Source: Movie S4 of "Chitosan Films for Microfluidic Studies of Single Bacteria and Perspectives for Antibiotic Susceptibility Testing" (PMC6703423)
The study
The authors coat glass slides with chemically defined chitosan polymers, mount them in microfluidic channels, and film single bacteria held on the coating, with or without antibiotics.

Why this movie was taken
It is part of the work on following the response to an antibiotic directly under the microscope. The cells are E. coli UTI227, a clinical strain from a urinary tract infection, on a chitosan-coated slide (chitosan C5 according to the text). The channel was rinsed just before imaging with LB medium containing ertapenem, a carbapenem antibiotic (3 mg/liter in the methods), and propidium iodide (PI). Grey is phase contrast (100× objective). Red is taken to be PI, a DNA dye that cannot cross the membrane of live cells and stains only permeabilised ones. Single panel, 18 frames, printed clock from 0 to 34 min, so about 2 min per frame. The methods give 25°C for experiments. Scale bar 5 µm.

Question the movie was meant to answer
What happens to the shape and PI staining of individual cells during exposure to ertapenem, when, and in how many cells?

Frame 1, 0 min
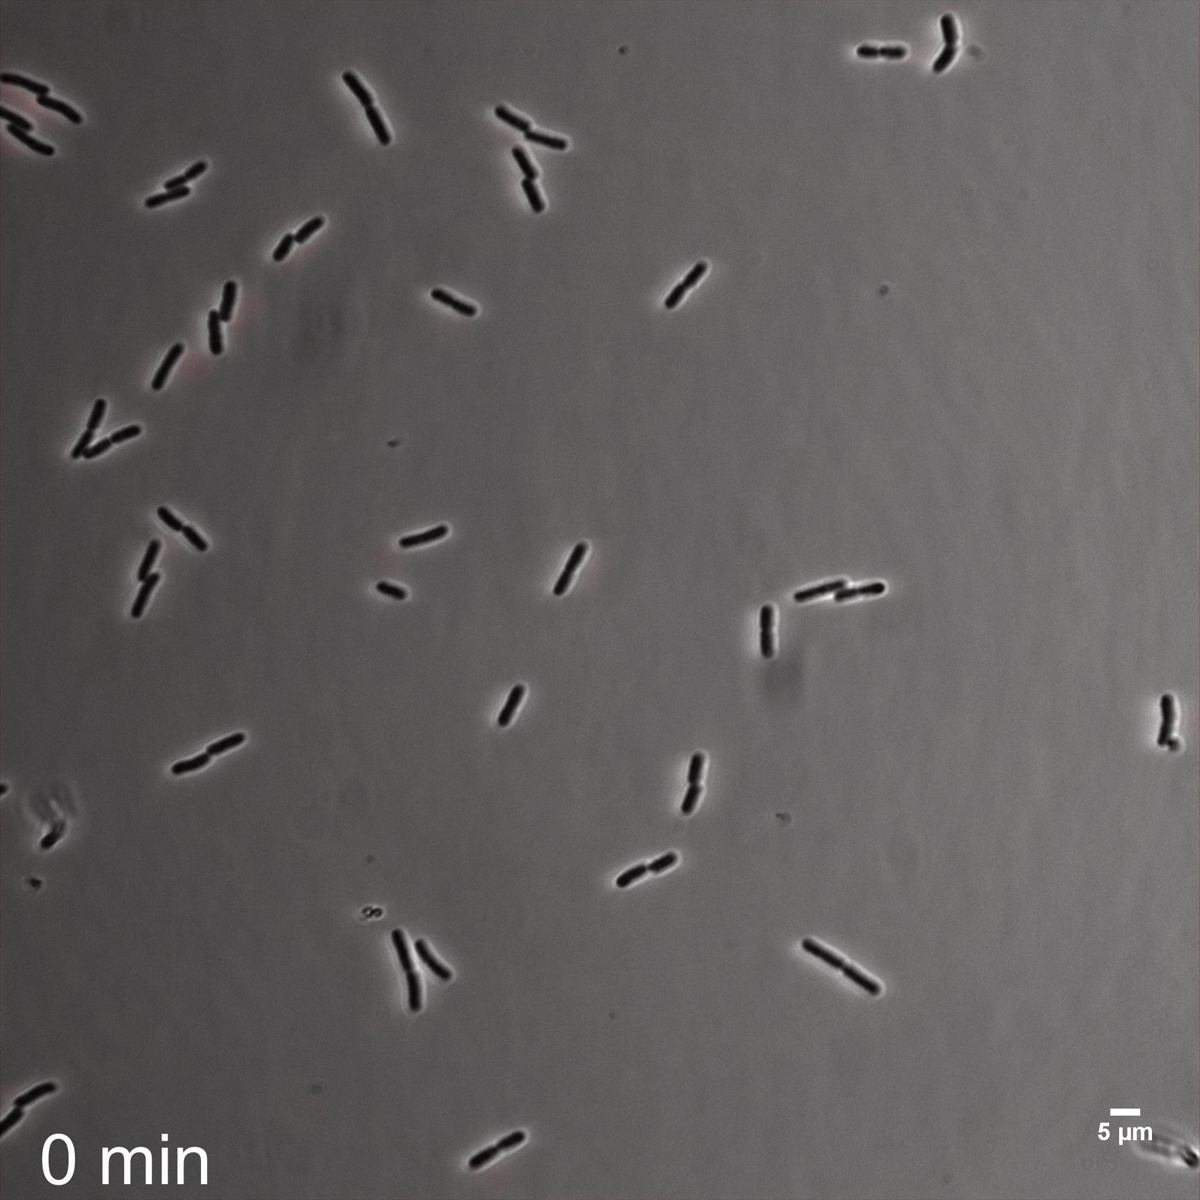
These E. coli rods hold their shape because a thin peptidoglycan mesh between the inner and outer membranes resists turgor. To grow, each cell must cut and re-stitch that mesh. The penicillin-binding proteins (PBPs) crosslink new strands: PBP2 acts with the elongation machinery along the side wall, and PBP3 builds the septum. Ertapenem, known from other work to acylate PBPs, especially PBP2 and PBP3, blocks crosslinking while wall-cutting enzymes can keep working, so growing cells are the most exposed. The chitosan, a polycation, probably holds the negatively charged envelopes electrostatically, letting each cell be followed. PI will report when the membrane barrier fails.

At the first frame the population looks intact and recently proliferating. Nearly all cells are smooth, uniformly phase-dark rods, indicating retained dense cytoplasm, and many are constricted at midcell or paired end to end with a sister, sometimes bent into a V. These septation sites are plausible weak points, but that is a prediction. No cell body is clearly PI-positive; the faint diffuse haze near some cells does not match their outlines and is not evidence of permeabilisation. One rod near the right edge has a small body at its pole, either an early bulge or attached debris. A single frame cannot show whether growth is continuing.

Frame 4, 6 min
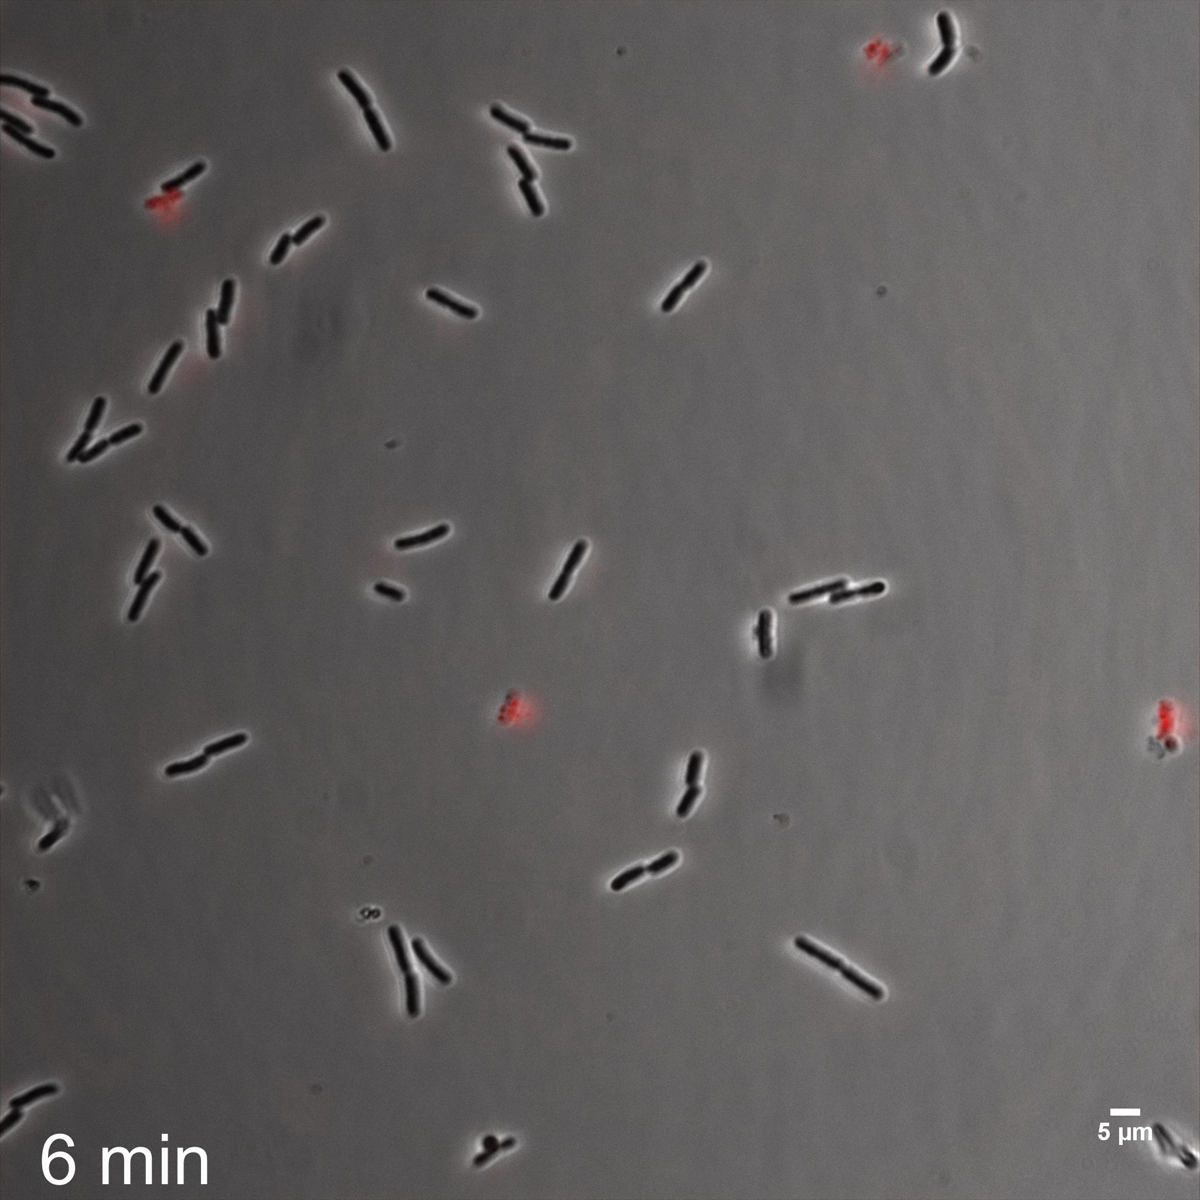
Ertapenem-exposed cells have begun to fail one by one, and in the cells that bulge the wall gives way before PI enters. In three dividing cells or sister pairs, a bulge forms at or near midcell: two by 2 min, one of them already a large sphere, and a third by 4 min. This supports the septum as a weak point, where wall cutting probably outpaces PBP3-dependent crosslinking and turgor pushes membrane through the gap. The rods beside that earliest large sphere have thinned while it persists, so cytoplasm has probably moved into it. It is still PI-negative, so the membrane barrier can outlast the wall.

The rod with the polar body is PI-positive at 4 min, but the body keeps its size while the rod collapses, so it was probably not an open bulge fed by that cytoplasm. By 6 min one midcell bulger, an isolated rod and one member of a pair have joined it; the last two show no bulge beforehand, so collapse took under about 2 min. Stained remains are ragged and pale, consistent with lysis and exposed DNA. Most other cells stay dark, and four sister pairs are already about 10-14% longer, so side-wall growth continues.

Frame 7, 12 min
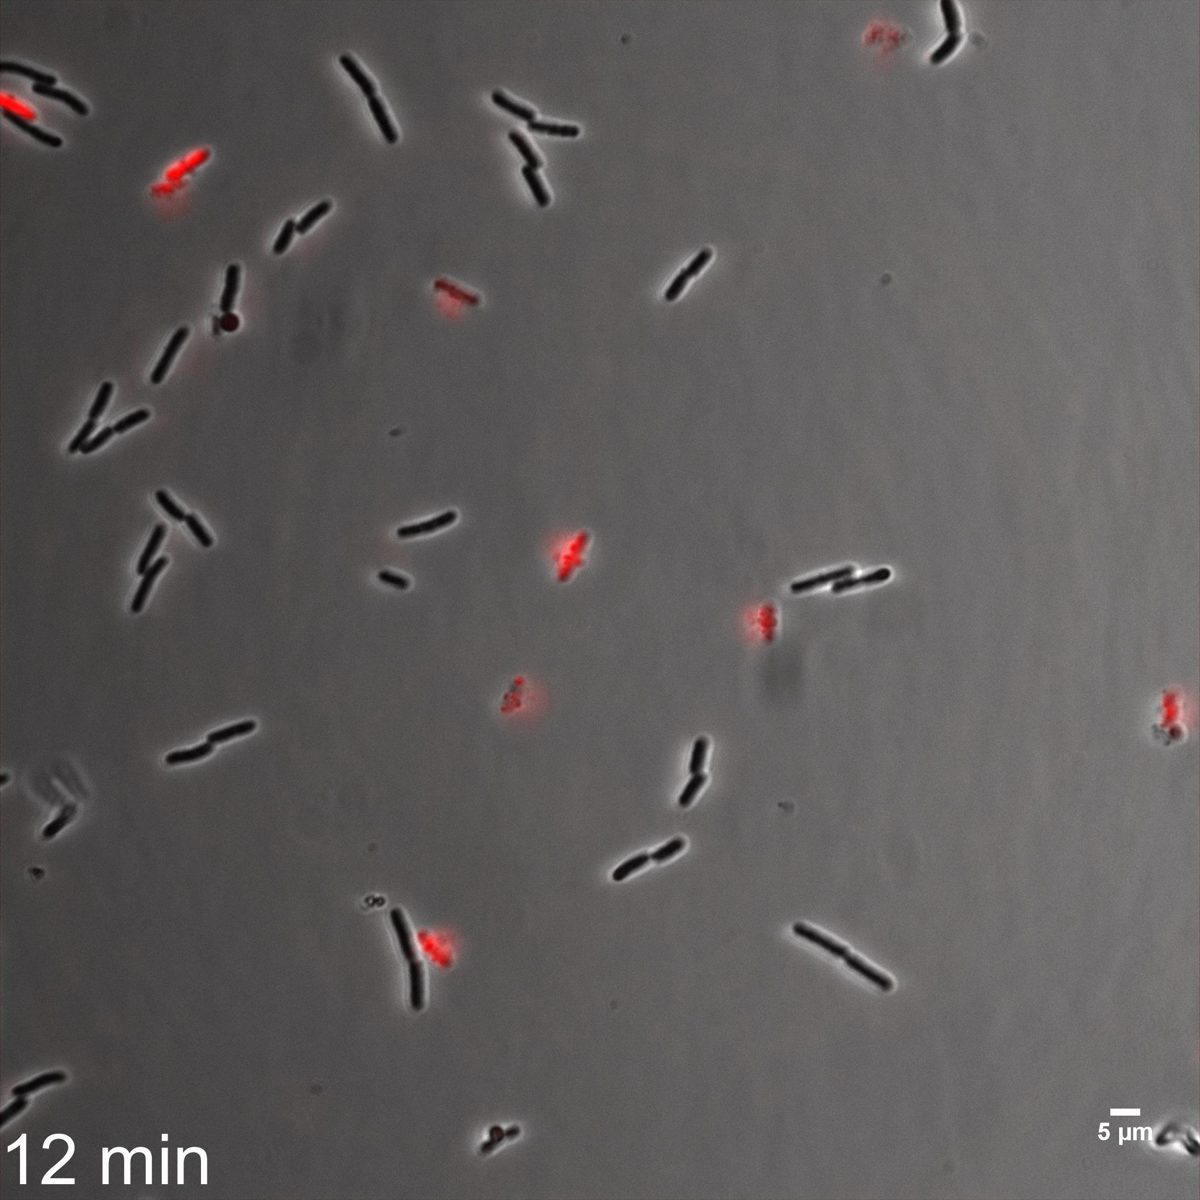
Ertapenem's killing is spreading faster, with individual cells failing by different routes. Six more bodies become clearly PI-positive, four by 10 min and two by 12, against four in the first 6 min. In one sister pair, one rod has by 8 min become a dark sphere beside a pale remnant, probably cytoplasm squeezed through a wall breach. The sphere persists with a faint PI tint that slowly deepens while intact rods show none, suggesting a largely retained but slightly leaky barrier; its sister stays a dark rod. In another pair, the second sister stains about 6 min after the first. Both cases suggest separate cytoplasms that fail independently.

The midcell bulger seen at 4 min stains by 10, yet the earliest large bulge is only faintly tinted at 12, so bulge lifetime varies. Other rods stain without a visible bulge; several have stained haze spreading to differing sides, consistent with DNA spilling from local ruptures. Most remaining cells are dark, and surviving pairs are now about 15-27% longer than at the start, so growth still loads the weakened wall.

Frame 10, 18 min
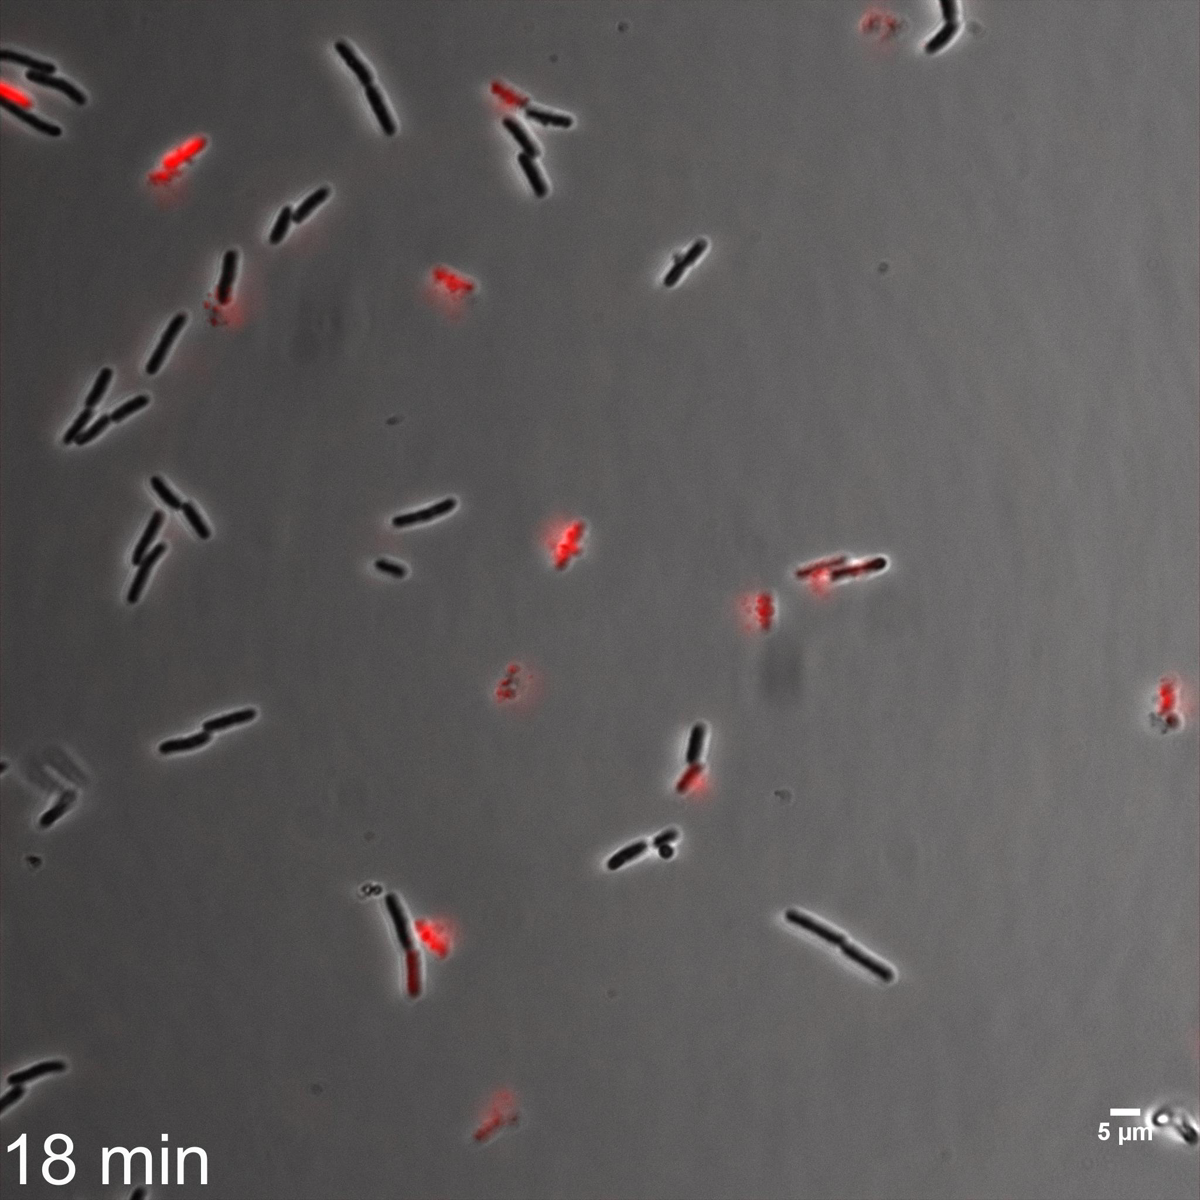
Lysis now comes in a burst while the survivors slow their growth. After no clear new staining at 14 min, the two long-lived bulged forms give way by 16 min, and cells at four more sites take up PI by 18. The earliest bulger thus resisted full staining for at least 12 min. The dark sphere lasted at least 6 min before leaving ragged debris and PI-positive haze, so membrane without adequate wall support can hold for minutes, then rupture abruptly.

Most newly stained rods showed no obvious bulge beforehand. Some keep their outline and dark cytoplasm while dimly stained, and one rod like this at 12 min was ragged and brighter by 14. Permeabilisation can therefore precede visible collapse.

Two other dividing cells or pairs bulge while PI-negative: one near midcell, slight from 14 min and clear by 18, the other from one sister, whose rod has thinned. Dark rods and pairs that lengthened about 1.4-2.2% per minute at first now manage about 0.5-1.3%. Blocked PBP2-dependent side-wall synthesis probably explains this, though the movie cannot exclude other stress.

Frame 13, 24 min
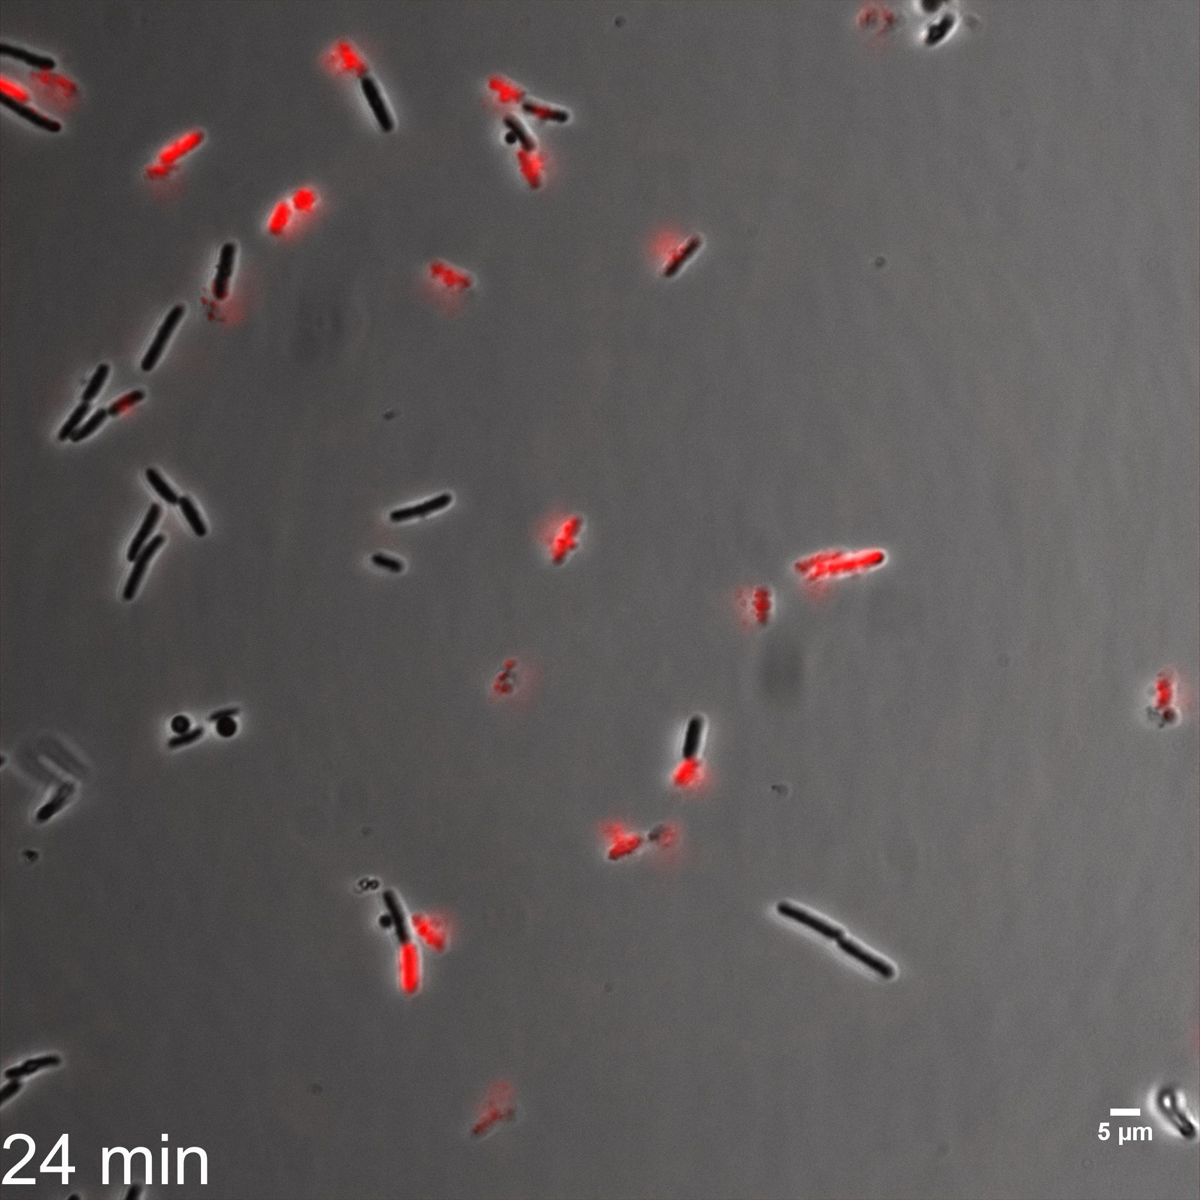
Ertapenem's killing continues at a high rate, with about ten more bodies becoming PI-positive: four by 20 min, two by 22 and four by 24. Both PI-negative bulgers from 18 min have ruptured, the midcell one by 20 and the one in a sister pair by 22; the latter's partner lysed by 24. These bulges were shorter-lived than the earliest one.

Dimly stained rods brighten strongly. In one pair, a rod still in outline and dimly stained at 20 min had by 22 shortened and rounded into a bright compact body. This supports an initial leak, with PI reaching more DNA as the barrier fails and the wall stops holding a rod.

New PI-negative bulges form on at least four rods. In one pair, one sister bulges faintly at 20 min and clearly by 22, the other by 24, each rod thinning beside a dark sphere, probably of escaped cytoplasm. These spheres lie alongside individual rods rather than at the sister junction, so weak sites are not confined to the latest septum.

Damage also shows without PI. In a bent pair, one sister becomes uneven and pale-centred from 20 min, and the other has given way to a dark sphere by 24. A single rod shortens abruptly by about 6% as a small protrusion appears near its middle at 22, which fits partial turgor loss through a small breach. Several other rods remain outwardly intact.

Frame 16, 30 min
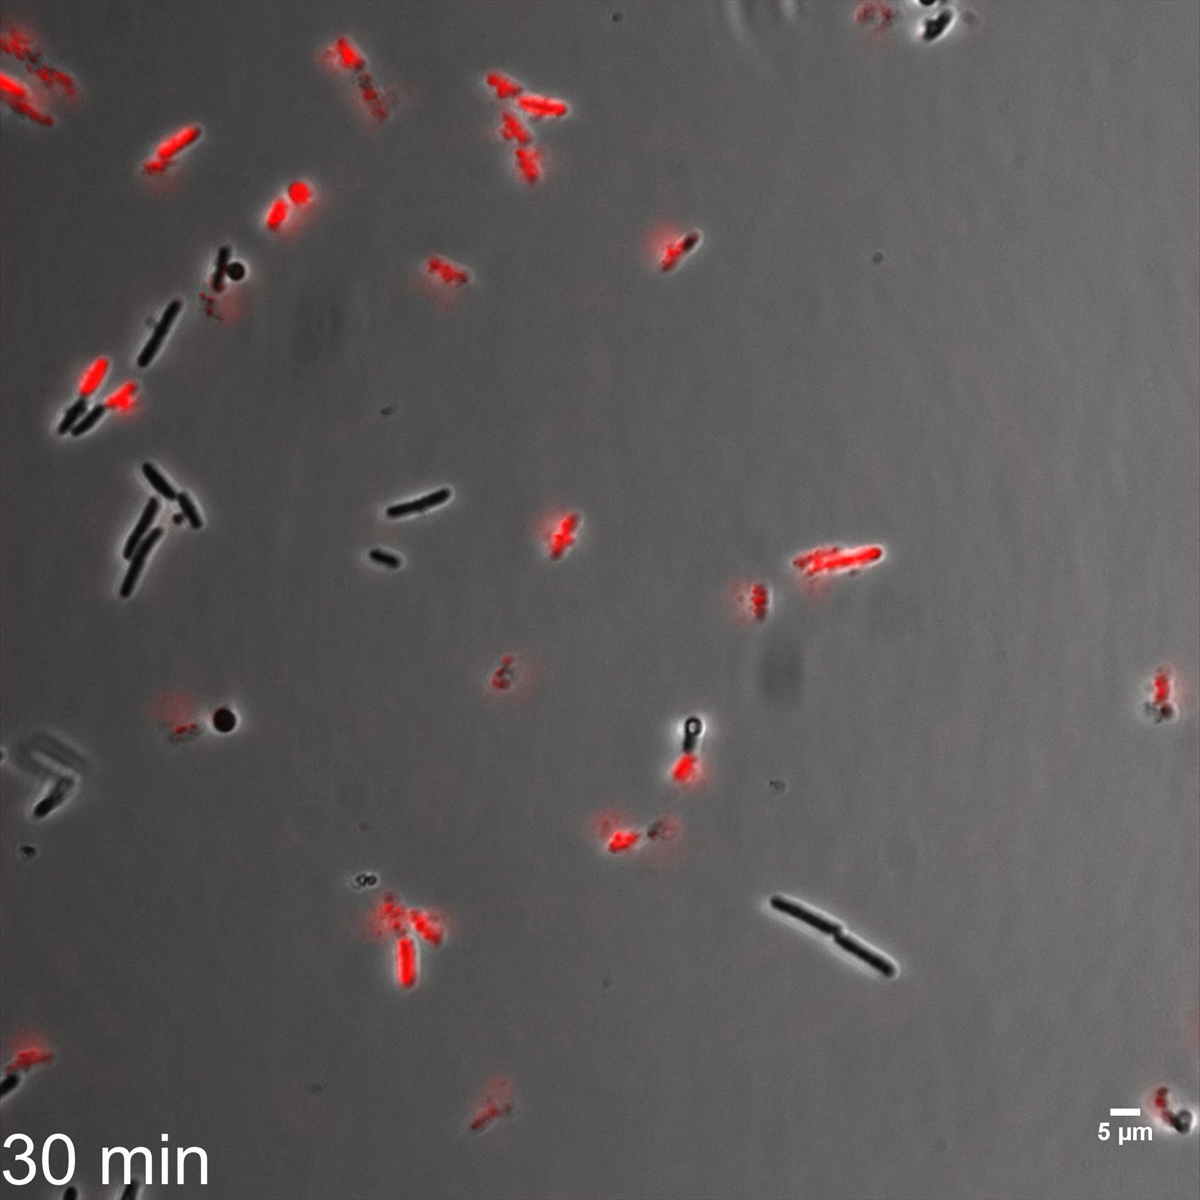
Ertapenem is still killing at about the same rate, with about nine more bodies becoming PI-positive: about five by 26 min, three by 28 and one by 30. Two dimly stained rods have also brightened.

The sisters that both had dark spheres at 24 min now diverge. One ruptured by 26, leaving PI-positive haze; the other's rod has vanished into its sphere, which remains dark with at most a faint tint. Nearly all its cytoplasm has probably emptied into a membrane-bound, spheroplast-like body. Both other bulges have burst, by 26 and 28.

New PI-negative bulges form beside a rod by 26 and another by 28, with a small, less certain one on a third at 30.

One rod whose sister had already lysed turned pale and rimmed at one end by 26, yet stays without clear PI. It may have lost or displaced cytoplasm, or be bulging toward the viewer, and one inner rod of the V-shaped cluster becomes uneven in a similar way by 30. Lack of PI therefore does not prove health. The long sister pair remains smooth and dark but has almost stopped elongating, at about 0.5% per minute, so wall growth is failing even in cells that have not yet ruptured.

